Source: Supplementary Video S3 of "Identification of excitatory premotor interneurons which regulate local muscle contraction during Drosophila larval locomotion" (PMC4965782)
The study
The authors look for interneurons in the ventral nerve cord that take part in larval crawling. They study two types, CLI1 and CLI2, present in each abdominal segment, using calcium imaging, anatomy and light activation.

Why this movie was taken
It tests what happens when both types are switched on together in an intact, freely moving third-instar larva. CLI1/2-Gal4 (R47E12-Gal4, Cha3.3-Gal80) drives CsChrimson, a channel opened by red light; this line also labels a few brain cells weakly. Larvae were fed all-trans retinal, which the channel needs. The companion control is w1118 crossed to UAS-CsChrimson. One larva is filmed through a stereomicroscope under dim light. The protocol was 20 s without light, 20 s of 660 nm light, 20 s without; recording was at 15 or 30 frames per second. The brighter image probably means the light is on, but no label says so. Whether the file is trimmed or sped up is not stated; no scale is given. The grey levels do not report neural activity.

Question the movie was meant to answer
Does the larva's movement or body shape change when the light is on, and if so how and for how long?

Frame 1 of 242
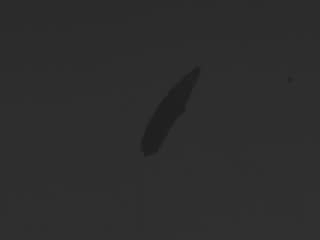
The system is a crawling larva: a soft, fluid-filled tube of repeated segments whose body-wall muscles are driven by motor neurons in the matching segments of the ventral nerve cord. In forward crawling, as known from other work, a wave of muscle contraction runs from tail to head. Each segment shortens and then relaxes, and interneurons set the timing from one segment to the next. CLI1 and CLI2 are candidates for that role. Here they carry CsChrimson, so red light should depolarise both types in all the labelled segments at once, replacing any sequential activity with a common drive. If they excite motor neurons, the body might shorten and the wave stall; if they act through inhibition, it might go slack. The weakly labelled brain cells could also contribute.

For now the image is dim, so the larva is probably in the period before light. Its body is extended and gently bowed, narrowing to one end that is probably the head, and it shows no overall shortening. The slight bulge on one flank could be a local contraction or bend, but the silhouette does not resolve segments. One frame cannot show whether a wave is running; this posture is the baseline for length and shape.

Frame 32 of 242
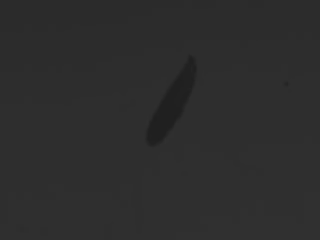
The larva completes part of a forward step in the dim, probably pre-light period, so the crawling circuit is working before any CsChrimson drive. The narrow front end first swings to one side and reaches forward while the rear barely moves. The rear then catches up, and the body ends about one sixth of a length farther on, slightly shorter. Front-then-rear progress fits the end of one peristaltic cycle and the start of the next. In other larvae, head and tail are pushed forward almost together at that handover, and the tail's advance starts the next wave of contraction (PMC9199175). Here the head leads by several frames, and the segmental wave itself is not resolved. The side swing probably reflects unequal left and right contraction in anterior segments, as in normal head casting.

The final apparent backward shift is shared by a nearby speck, so it is not backward crawling. The narrow end leads, supporting its identity as the head. The flank bulge stayed put while the body moved past, so it was not a local contraction as I suggested earlier.

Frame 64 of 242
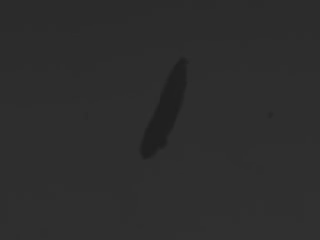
The crawling circuit is still cycling rhythmically in the dim, probably pre-light period, and the larva repeats the head-then-tail sequence. The narrow head end reaches forward first and the body lengthens by about a tenth. The head then pauses while the tail catches up and the body returns to its starting length, and a second head extension begins by the end. Measured against the nearby speck, the tail has gained almost a fifth of a body length and the head rather more. This fits one peristaltic cycle running into the next, probably with segmental motor neurons recruited in turn, though the wave itself is unresolved.

One cycle takes roughly 22 frames. About two in five of these repeat the image before, leaving some 13 recorded images. At 15 images per second that is about 0.9 s, close to the 1.1 s stride measured in other third-instar larvae (PMC9199175); at 30 it would be an unusually quick 0.4 s, so 15 is likelier. The knob emerging beside the tail stays fixed relative to the speck as the body slides past, so it is not a contracting segment. The larva shows no sustained shortening or arrest, leaving a rhythmic baseline for the light test.

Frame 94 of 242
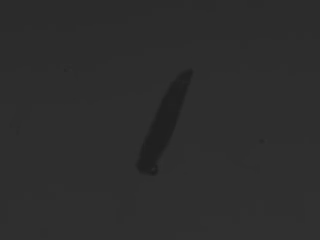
The crawling circuit finishes one step, then seems to pause its stepping while the larva redirects its head. Measured against the nearby speck, the tail first gains just under a tenth of a body length and the body shortens, a quick posterior pull-up. The tail then makes no appreciable further gain for about 25 frames, at least as long as the previous full cycle of roughly 22. Meanwhile the head swings to one side, then stretches forward along the new heading, so the body lengthens by more than a tenth.

Asymmetric contraction of anterior body-wall muscles probably makes the bend, while posterior segments hold their grip. In larvae generally, such head casts interrupt peristalsis and precede turns. A slow or delayed wave is the alternative. The knob by the tail stays fixed relative to the speck, so it still belongs to the substrate.

The field remains dim, so this pause is probably spontaneous: a brief stall or head swing alone under light would not establish a CsChrimson effect.

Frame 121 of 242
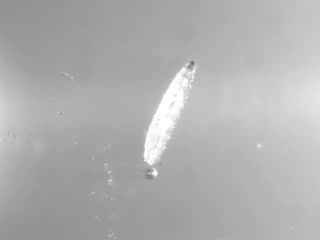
The crawling circuit ends its pause and completes a step, so the red light reaches a larva that can still crawl. While it is still dim, the tail pulls away from the fixed droplet by about a tenth of a body length, with little net head advance, and the body shortens by a similar amount. This fits posterior contraction completing a delayed wave, and shows that the earlier stall was temporary. The head then reaches forward again, more slowly, by nearly a tenth.

The field brightens only at the last frame, so this is probably the first moment at which CsChrimson depolarises CLI1, CLI2 and the weakly labelled brain cells. The larva is now long and tapered, near its length before the tail pull, with no shortening or slackness. Its dark anterior tip is probably the mouthparts, supporting the head's identity. The last head extension took place in the dim, so it is ordinary crawling, not a light response. The larva's brightness is reflected light, and any motor effect must appear in later frames.

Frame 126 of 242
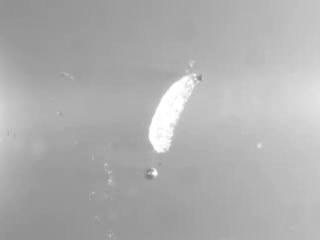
The body wall now contracts from both ends, the first clear change since the light probably came on. Relative to the fixed droplet, the tail moves forward by about a seventh of the starting length. The head, instead of holding its reach, withdraws by a similar distance, leaving substrate specks exposed where it had been. The larva loses roughly a fifth to a quarter of its end-to-end length within five frames, against about a tenth in earlier steps, and its rear becomes blunt and stout. Shortening comes first; the anterior then curls toward one flank, which slightly exaggerates the end-to-end loss.

Withdrawal at both ends suggests longitudinal muscles contracting in many segments together, rather than in sequence. Probably CsChrimson-driven CLI1 and CLI2 excite motor neurons across segments, with the bend reflecting unequal left and right tension. Brain cells, a startle to light, or a tail pull coinciding with head withdrawal remain possible. Whether the shortening persists will help separate tonic drive from a brief startle.

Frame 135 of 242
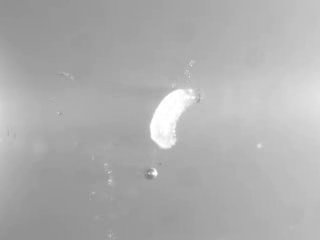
The body wall goes on contracting and now bends as well, so the response looks more like continuing muscle drive than a single twitch. The head withdraws steadily while the tail edges forward by only about a twentieth of the starting body length. After that the tail stays put, and the front curls further toward the same flank. End-to-end length falls by roughly another quarter; much of this comes from the curve, but the body also shortens along its axis and becomes stouter, so bending alone does not explain the loss.

The head retreats much farther than the tail advances, unlike the earlier steps, in which head reach and tail pull-up carried the body forward. Probably CsChrimson-driven CLI1 and CLI2 recruit longitudinal muscles across many segments, more strongly on the concave flank. Brain-cell drive could also produce this bend; a light-avoidance turn is less likely, because red light of 625 nm is outside the larva's own light sense (PMC4466337). No re-extension appears yet, but this shortening has lasted less than one baseline cycle, so tonic drive is not established.

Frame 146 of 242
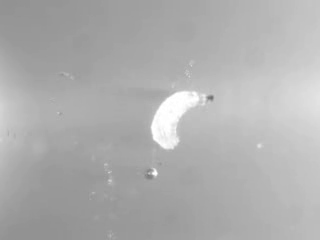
The trunk stays contracted while the head regains some movement, so the response is no longer a uniform whole-body shortening. The head first curls a little further toward the concave flank. It then pushes its dark mouthparts out as a narrow snout and swings partly back, adding roughly a sixth to the shortened body. The trunk behind it remains stout and bent, its concave flank finely puckered, and the tail makes no clear forward gain.

The shortening has now lasted about one baseline crawling cycle without a tail pull-up or trunk re-extension. This fits sustained muscle drive better than a brief twitch, and differs from the earlier dim-light pause, when the body stayed long. Probably CsChrimson-activated CLI1 and CLI2 keep abdominal motor neurons active, while the most anterior muscles partly escape; pressure from the squeezed trunk may help push the snout out. Head casting during a light-avoidance turn, or drive from the labelled brain cells, remains possible.

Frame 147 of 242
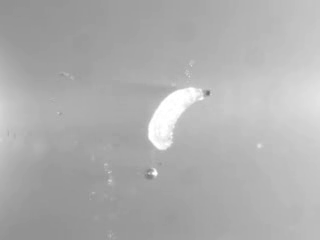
The larva partly unbends while its trunk stays contracted, so the left-right imbalance eases before the shortening does. Both ends swing away from the concave side while the middle holds its place. The tail slides sideways toward the convex flank by roughly a tenth of the current body length, and the straight distance from tail to mouthparts grows by about a tenth. Length along the body axis barely changes and the trunk stays about as stout, so this is mostly straightening, not true re-extension. The snout draws partly back as the segments just behind it narrow, possibly as that region lengthens slightly.

Concave-flank muscles probably relax, or the opposite flank pulls harder, while bilateral drive persists. The tail's sideways slip shows no forward step. A light-avoidance head cast would also straighten on its return. The whole shift falls within one recording interval, less than a tenth of a second at 15 images per second, so the muscles change tension quickly.

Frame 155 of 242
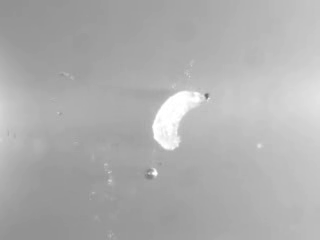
The larva bends again with its trunk still contracted, so the earlier straightening was a brief easing of the left-right imbalance, not the start of recovery. It straightens slightly more and stays so for about four frames. The tail then swings toward the same concave flank as before, by about a seventh of the tail-to-mouthparts distance, while the mouthparts stay almost in place. That distance falls by roughly a tenth, partly through curvature. Length along the body axis also falls by up to a tenth, as the snout draws in and the rear corner of the concave flank puckers, so some of the recent head extension is lost.

Longitudinal muscles on that flank, now including posterior segments, probably contract more strongly again on top of continuing bilateral drive. The shortening has now outlasted one baseline cycle of about 22 frames with no trunk re-extension or forward tail pull. This strengthens the case for sustained drive, probably from CsChrimson-activated CLI1 and CLI2, over a brief startle. The shifting bend suggests that the motor circuit still varies rather than locking rigidly; light avoidance or brain-cell drive could contribute.

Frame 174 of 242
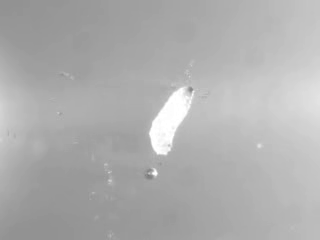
The larva unbends again while its trunk stays short, so the left-right imbalance fades but the overall contraction does not. It holds its curve almost still for about ten frames and then opens slowly. In the last few frames the head swings quickly back toward the convex side, drawing the snout into a blunt front end and exposing substrate marks where the mouthparts had been. The straight tail-to-mouthparts distance grows by somewhat under a tenth, but length along the body axis does not increase, so this is not re-extension. The tail slips slightly back toward the fixed droplet rather than stepping forward.

Concave-flank muscles probably relax, or the opposite flank contracts, while bilateral longitudinal drive persists. The snout's retraction suggests that anterior segments are contracting again. With the field still bright, shortening has lasted about two baseline cycles without a completed step, favouring sustained drive, probably through CLI1 and CLI2, over a brief startle. A head cast could explain the swing, but not the lasting shortness.

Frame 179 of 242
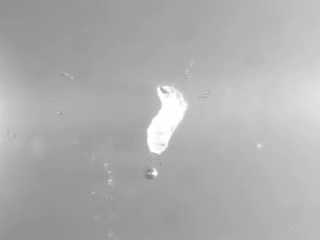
The larva throws its head across to the opposite flank while its trunk stays contracted, so the motor circuit can still switch sides during the sustained shortening. The mouthparts sweep steadily toward the formerly convex side by more than a third of the current body length. The anterior segments hook, and the outer shoulder becomes angular. The rear loses most of its old curve as the tail slides slightly the same way. Tail-to-mouthparts distance falls by about a tenth, but length along the body axis hardly changes and no forward step follows.

Anterior longitudinal muscles probably contract on the new concave flank while those opposite relax. This continues the earlier swing and argues against my suggestion that CsChrimson-driven CLI1/2 simply pull one flank harder. Bilateral drive probably keeps the trunk short, while head-casting circuits, perhaps engaged by light avoidance or labelled brain cells, steer the front.

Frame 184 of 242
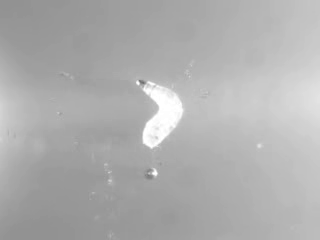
The larva lengthens along its body axis while the field is still bright, regaining about the length of its earlier snout extension, so the contraction loosens in front for a second time. The head keeps turning toward its new side, and the anterior segments unfold from a tight hook into a tapered snout, with the mouthparts pushed out last and bands between segments showing behind them. Axial length grows by roughly a sixth, though the tail-to-mouthparts distance hardly changes because the body bends more sharply at mid-trunk. The trunk stays stout.

Meanwhile the tail moves away from the fixed droplet by somewhat under a tenth of the body length. The earlier snout extension under bright light brought no clear tail gain, so stepping may be partly returning, but no full cycle is shown.

Anterior longitudinal muscles probably relax, and posterior contraction may push fluid forward to help extend the snout. CLI1/2 drive could be weakening through adaptation, or head-casting and crawling circuits may be partly overriding it; a stretch within a turn could look similar.

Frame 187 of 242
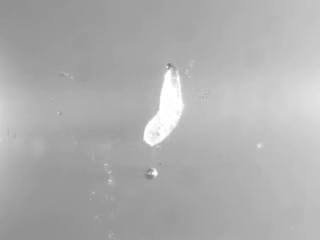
The larva sweeps its head back from the new side and opens its mid-trunk bend, so this is a redirection of the front rather than a completed forward step. The mouthparts travel about two-fifths of the body length within two recorded images, a fast swing. The tail-to-mouthparts distance grows by about a fifth, but axial length barely changes, so nearly all of that gain is straightening. The rear keeps its bend and its stoutness and hardly moves from the droplet, so the earlier tail gain has not yet become renewed stepping.

The recent lengthening is nevertheless kept: the front half stays tapered and looks slimmer, rather than collapsing into the earlier stout form. Anterior longitudinal muscles on the concave flank probably relax while those opposite contract, with posterior segments still holding. Since the field remains bright, CLI1/2 drive probably persists but no longer enforces full shortening in front; head-casting circuits could be overriding it there.

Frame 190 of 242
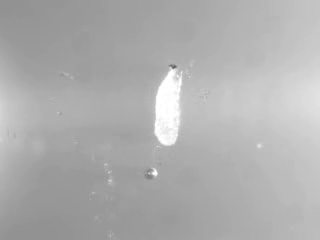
The larva straightens by bringing its rear into line behind a nearly stationary head, so posterior left-right imbalance now fades as the anterior imbalance did earlier. The tail slides sideways by nearly a fifth of the body length within two recorded images, and the mid-trunk bend disappears. The mouthparts move only slightly sideways, possibly because the mouth hooks grip the substrate. The tail gains no ground along the body axis, so this is realignment to the new heading, not a forward step.

The front half also broadens and length along the axis falls by about a twentieth, so the slimming I took as persistent loosening is partly reversed, although a slight body roll could alter the apparent width. Posterior muscles on the concave flank probably relax while bilateral drive, plausibly from CLI1/2 in the still-bright field, keeps the trunk short. Completion of a light-avoidance turn could produce the same straightening.

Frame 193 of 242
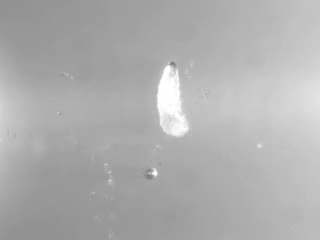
The larva pulls its tail forward while its head holds and edges ahead, so its posterior segments are contracting in a way that resembles the start of a forward step. The tail gains about a tenth of the body length away from the droplet and swings sideways by slightly more. The mouthparts advance only a few percent, so the body shortens further, by almost a tenth. The rear broadens and puckers on its newly concave flank, while the front becomes slimmer.

At the first contraction under bright light, the head withdrew as the tail came forward; here it does not. Posterior longitudinal muscles, stronger on the concave flank, probably shorten and push body fluid forward, narrowing the front as anterior muscles yield. This suggests that sequential crawling activity is re-emerging despite probable continuing CLI1/2 drive in the bright field. However, no wave has yet travelled forward, and a one-sided posterior contraction within the lasting shortening could look similar.

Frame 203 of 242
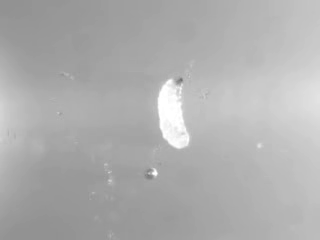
The larva moves backward rather than finishing a forward step, so the crawling that seemed to be re-emerging did not carry through. The head first bends toward the same flank as the tail, deepening the C-shape, and pushes its mouthparts out as a thin snout while the rear barely moves. The tail then starts to slide back while the snout is still out; the snout draws in and the head retreats as the slide finishes. In all, the tail slips toward the fixed droplet by about a sixth of the body length, more than undoing its recent gain. The rear narrows and its pucker smooths out, while axial length ends about the same or slightly shorter.

Posterior longitudinal muscles probably relax first and anterior ones shorten after, shifting fluid rearward. Because the tail leads, simple recoil of the posterior contraction is likelier than a backward wave, which in other larvae runs from head to tail. The field is still bright and the trunk remains short, so CLI1/2 drive probably persists, with labelled brain cells or light avoidance perhaps biasing the larva toward retreat.

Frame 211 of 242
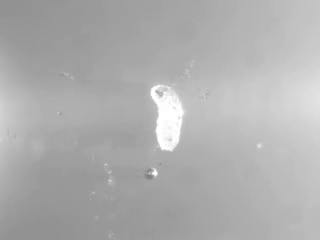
The larva reverses its bend while its trunk stays short, so the motor circuit again switches sides within the lasting contraction instead of resuming crawling. The body barely moves at first, then the head swings through a nearly straight posture and hooks quickly toward the formerly convex flank, carrying the mouthparts about a third of a body length. The tail follows the same way by about a sixth, but slips only a few percent rearward. Axial length hardly changes, and the mouthparts end up inside a blunt head outline, probably because the head is drawn in or slightly rolled. With the snout gone, the larva is again about as short as in the first strong contraction, so the loosening in front has been lost.

Anterior muscles on the new concave flank probably contract as those opposite relax, with rear segments then realigning. With no sustained retreat, recoil of the posterior contraction remains likelier than a backward wave. The field is still bright, so CLI1/2 drive probably keeps the trunk short on both sides while head-casting circuits, engaged by light avoidance or the labelled brain cells, steer the front.

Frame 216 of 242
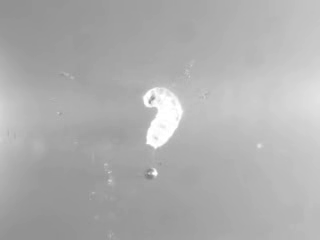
The larva tightens its new bend from both ends while its trunk stays short, so one flank's muscles are now contracting along most of the body. The mouthparts curl back toward the tail by roughly a seventh of the body length, and the tail swings toward the same concave side by about a fifth, gaining only a few percent away from the droplet. The mid-trunk hardly moves and acts as the hinge. Tail-to-mouthparts distance falls by about a fifth, but axial length does not clearly change, so this is curling rather than further shortening or a step.

Longitudinal muscles on the concave flank, including posterior segments, probably contract while those opposite yield, on top of bilateral drive plausibly from CLI1/2 in the still-bright field. Reversals of this bend favour head-casting or light-avoidance circuits steering it.

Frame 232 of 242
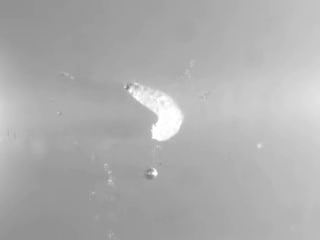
The larva now lengthens in front and then shortens behind, the most step-like sequence yet under bright light. The mouthparts push out of the curled head as a narrow snout, then the front swings open away from the concave side. Axial length grows by roughly a seventh while the tail gains about a tenth of the body length from the droplet. The head then stays almost still as the tail pulls in along the curved rear axis, which becomes short and rounded with a newly puckered concave flank. The front stays slim and tapered.

Anterior longitudinal muscles probably relax while posterior ones contract, pushing body fluid forward; mouth-hook grip may hold the head. The field shows no clear dimming, so CLI1/2 drive probably persists but no longer enforces shortening along the whole body, through adaptation or competition from crawling and head-casting circuits. A similar posterior pull earlier failed to become a step, and no contraction has yet travelled forward, so recovered crawling is not shown.

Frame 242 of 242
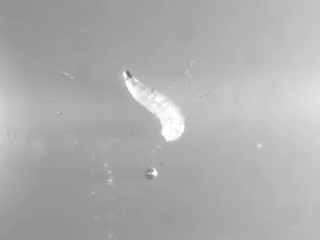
The larva unfolds its rear and reaches forward again, so the posterior contraction eases, but it has not completed a forward step. The head first draws in slightly as the mid-trunk bend sharpens. The head then pushes out while the tail swings into line, and the mouthparts finally emerge on a slender snout. Tail-to-mouthparts distance grows by about a third, mostly through straightening. Axial length rises by only about a twentieth to a tenth as the rear slims, and the tail gains no clear distance from the droplet.

Concave-flank posterior muscles probably relax, followed by anterior extension. This could be the end of a forward wave, but no contraction visibly travels headward, and a head cast could look similar.

The clip ends with the field still bright, so recovery after light cannot be judged. Overall, the larva contracts soon after probable light onset, bends repeatedly and stalls for several baseline cycles, with partial loosening in front. This supports shared motor excitation through CLI1/2. In the companion control movie the larva goes on crawling through the same brightening, so light avoidance alone is an unlikely cause; the labelled brain cells are not excluded.

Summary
A Drosophila larva crawls when segmental circuits in the nerve cord activate body-wall muscles in sequence from tail to head. From frames 1 to 120, in the dim field, the larva repeatedly extends its head and pulls up its tail, about one cycle per 22 frames, with one pause for a head cast (around 69–97).

The field brightens at frame 121, probably as CsChrimson begins to depolarise CLI1 and CLI2. By frame 126 both ends draw inward and the body loses a fifth to a quarter of its length. The trunk stays short and stout while the bend eases and returns (135–174), then reverses side (174–179, 203–211). The front loosens at 145–150 and 184–187, but full shortening returns by 203–216. A tail pull at 193 is undone by 203, and another between 216 and 232 is followed by head reach at 242, without a completed forward step.

The likely mechanism is shared excitation of motor neurons in many segments, overriding their sequence. Neither neural nor muscle activity was measured.

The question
The movie answers this largely. Movement and shape both change when the field brightens: the larva shortens from both ends within about five frames (121–126), stays short and bent, and stops advancing in regular steps. Along its axis it is about 40% shorter than at light onset at frames 136–140 and again near 206–216, and 20–25% shorter when the snout extends (147–150, 184–187, 240–242). So the effect fluctuates rather than fading steadily.

It lasts to the end of the clip, about 120 frames or five baseline cycles. Two in five frames are repeats; if recording was at 15 images per second, that is about 5 s of light, and the first shortening takes a few tenths of a second at most. Recovery is unknown because the clip ends bright. The companion control larva keeps crawling at a similar pace through the same brightening, so light alone is an unlikely cause. These are single larvae, and the labelled brain cells are not excluded.

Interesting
First, the bend switches flanks while the trunk stays short (174–179, 203–211). Left-right steering may therefore remain active above a bilateral drive. I am confident of the switching, but not of its cause. Counting bend reversals in many control larvae, and with CLI expression excluded from the brain, would test it.

Second, the head and anterior segments extend while the trunk remains stout (146, 184, 242). Anterior motor neurons may receive less CLI drive, or trunk pressure may push the snout out. I am moderately sure of the regional difference. Segment-by-segment length tracking, with muscle calcium imaging during activation, could separate these.

Third, step-like posterior contractions return under light but do not become steps (193, undone by 203; 216–232). The tail begins to slip back at 198–200, before the snout is drawn in, which looks more like recoil than a backward wave. The wave generator may still start but fail to propagate. I am least sure here, because segmental waves are not resolved. Motor neuron imaging in isolated nerve cords at graded light levels would show whether waves start and where they stop.

